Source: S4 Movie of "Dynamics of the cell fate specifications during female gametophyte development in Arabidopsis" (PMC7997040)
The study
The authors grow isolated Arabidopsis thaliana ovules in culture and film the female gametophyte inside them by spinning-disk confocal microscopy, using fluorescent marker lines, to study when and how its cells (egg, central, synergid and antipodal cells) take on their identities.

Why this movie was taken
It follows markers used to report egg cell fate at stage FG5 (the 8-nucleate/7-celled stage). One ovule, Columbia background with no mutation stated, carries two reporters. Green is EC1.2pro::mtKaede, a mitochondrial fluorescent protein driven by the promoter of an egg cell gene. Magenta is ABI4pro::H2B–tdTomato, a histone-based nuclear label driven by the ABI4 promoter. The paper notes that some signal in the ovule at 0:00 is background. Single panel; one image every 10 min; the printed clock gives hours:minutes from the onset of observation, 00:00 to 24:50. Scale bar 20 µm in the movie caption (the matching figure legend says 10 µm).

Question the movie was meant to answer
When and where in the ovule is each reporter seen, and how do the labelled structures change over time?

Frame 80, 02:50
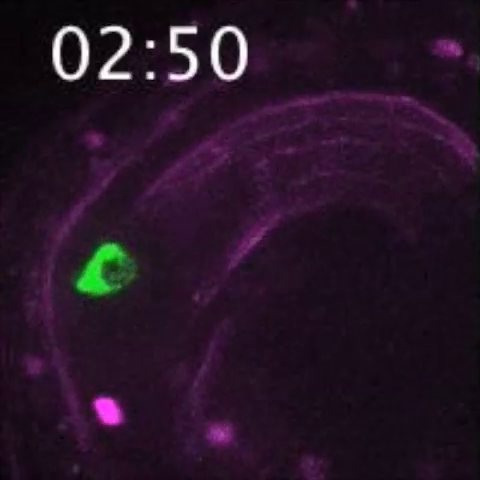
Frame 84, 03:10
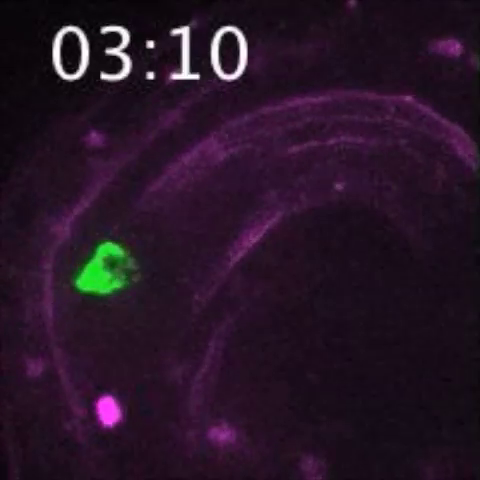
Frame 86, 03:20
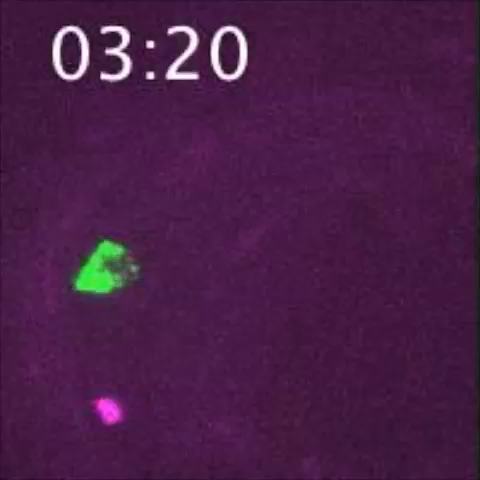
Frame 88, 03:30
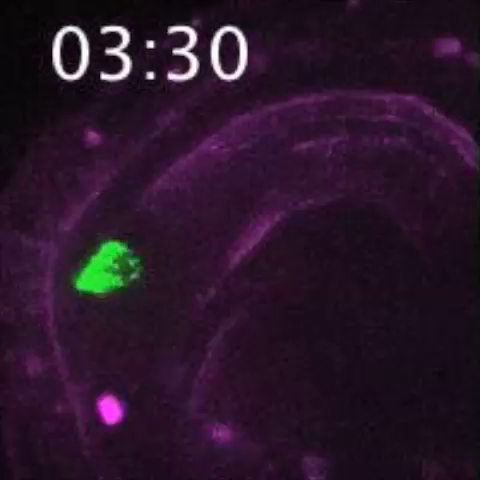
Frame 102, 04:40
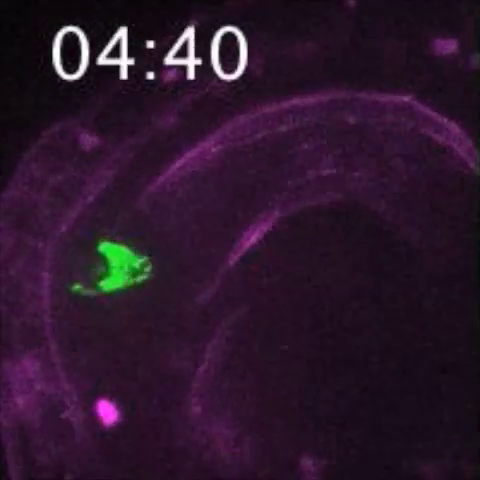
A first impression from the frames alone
Mitochondrial polarity inverts in about an hour, as the labelled cell begins to lengthen. Seen: at 02:50-03:30 the dense EC1.2-driven mtKaede mass fills the tapered end and a mitochondria-poor space lies on the inner side. By 04:10 a cleft opens from the tip side, and by 04:40 the dense mass caps the inner end with a hollow behind it. The labelled region starts to extend into the sac over the same frames. Later the mass loosens and regathers, but the bulk never returns to the tip. Known: mature Arabidopsis eggs have a chalazal nucleus and large vacuoles. Inference: one rapid vacuole opening or coalescence may set the lasting layout and start elongation, about 12 h before ABI4 output. This would be a discrete step rather than gradual maturation. A focal change could contribute.

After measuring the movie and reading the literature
A vacuole may suddenly open in young egg cells
In the one young Arabidopsis egg cell filmed with a mitochondrial label, the tip lost about three quarters of its mitochondrial signal within about 80 minutes, possibly because a vacuole opened there; one other ovule with a vacuole-directed marker shows a compatible shift within 20 minutes.

The decisive tests are missing: no tonoplast marker, no early nuclear marker, no z-stack, and only 1 of the paper's 4 mtKaede time-lapses is released. What follows is one ovule plus one partial parallel.

A mature Arabidopsis egg has its vacuole towards the micropyle and its nucleus towards the sac interior. This movie may catch that layout arising. Until 03:50 mitochondria fill tip and middle, around a round inner space, probably the nucleus, since Fig 2A shows a large one there. At 04:00 a wide cleft is present at the tip side. A fixed tip zone loses about three quarters of its signal between 03:20 and 04:40 while total signal stays similar. Surrounding tissue is in register and equally sharp, so whole-field drift or defocus does not explain it; local rotation might.

Several measurements go against the first reading. Signal was roughly symmetric by thirds beforehand, the unweighted mask centroid moves little, and at 04:40 the dense mass is a central band. Only from about 06:50 does most of it wrap the inner space. The inner edge advances before the cleft is visible, by an amount that depends on threshold; then pauses; the main lengthening, about 5.5 µm, runs from about 05:00 to 07:10. Vacuole opening as trigger of elongation is therefore not supported.

In S7, 1 of 5 other movies opened, a vacuole-directed egg protein first surrounds the nucleus. Its tip/inner ratio rises from 0.10 to 1.29 in 20 minutes, then falls back to 0.46-0.82. By eye the nucleus shifts inward while the synergid nucleus stays; automated tracking failed. The other four movies cannot test onset.

I infer vacuole opening or coalescence at about 0.65. Local rotation, cytoskeletal clustering and a migrating earlier vacuole remain.

The paper uses the movie for promoter timing. Fig 3A skips from 2:50 to 11:10, and neither the passages read nor the two reviewer files searched mention this change. The nearest opened paper describes the mature layout and its loss after fertilization. The end state is known; a short, datable onset was not found in a limited search. Tonoplast and nuclear markers in z-stacks every 1-2 min over several ovules would decide.

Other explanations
1. Local rotation or change of imaged depth (about 0.15). For: maximum projections were used for at least one microscope, projection depth for S4 not found, no 3D data. Against: stable walls and registration, progressive sequence, lasting change.
2. Cytoskeletal clustering of mitochondria without a new vacuole (about 0.10). For: mitochondria follow F-actin in zygotes; the centroid moves little. Against: sharp-edged void and the S7 signal.
3. The inner hole is itself a vacuole that moves tipward (about 0.10). For: tracked void goes from about 0.8 to 0.4 through one image with none. Against: a dim inner area remains beside the cleft; Fig 2A puts a large nucleus there.
4. Reporter build-up or saturation alone. Rejected: total green is roughly constant while the tip loses about 75%.

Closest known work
Nearest opened: PMC10095797 (keyword passages), mitochondria in Arabidopsis egg and zygote. Same: egg mitochondria lie outside a centre probably occupied by large vacuoles; when vacuoles shrink after fertilization mitochondria enter the centre, then become polar. Left as new: when and how fast the layout arises in the immature egg.
PMC7997040 (source, opened): same movie, event not described in passages read.
PMC10739889 (abstract only): mitochondria and vacuolar membrane profiles in elongating zygotes; after fertilization.
PMC9513470 (abstract only): tonoplast pumps and nuclear spacing in gametophytes; not egg vacuole opening.
Kimata 2019 and Mansfield 1991 seen only as citations, not opened; either might bear on this.

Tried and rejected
Largest-component segmentation dropped the tip fragment after 05:50 and was replaced by fixed-axis profiles. Automated egg-nucleus tracking in S7 failed (often picked the synergid nucleus; printed clock misscaled), so the nuclear shift there is by eye only. S7 length by threshold grows with brightness and was not used for order. S14 begins with the egg already large. Whole-field drift, blur and display glitches were tested and rejected as causes. Six searches found no matching report.

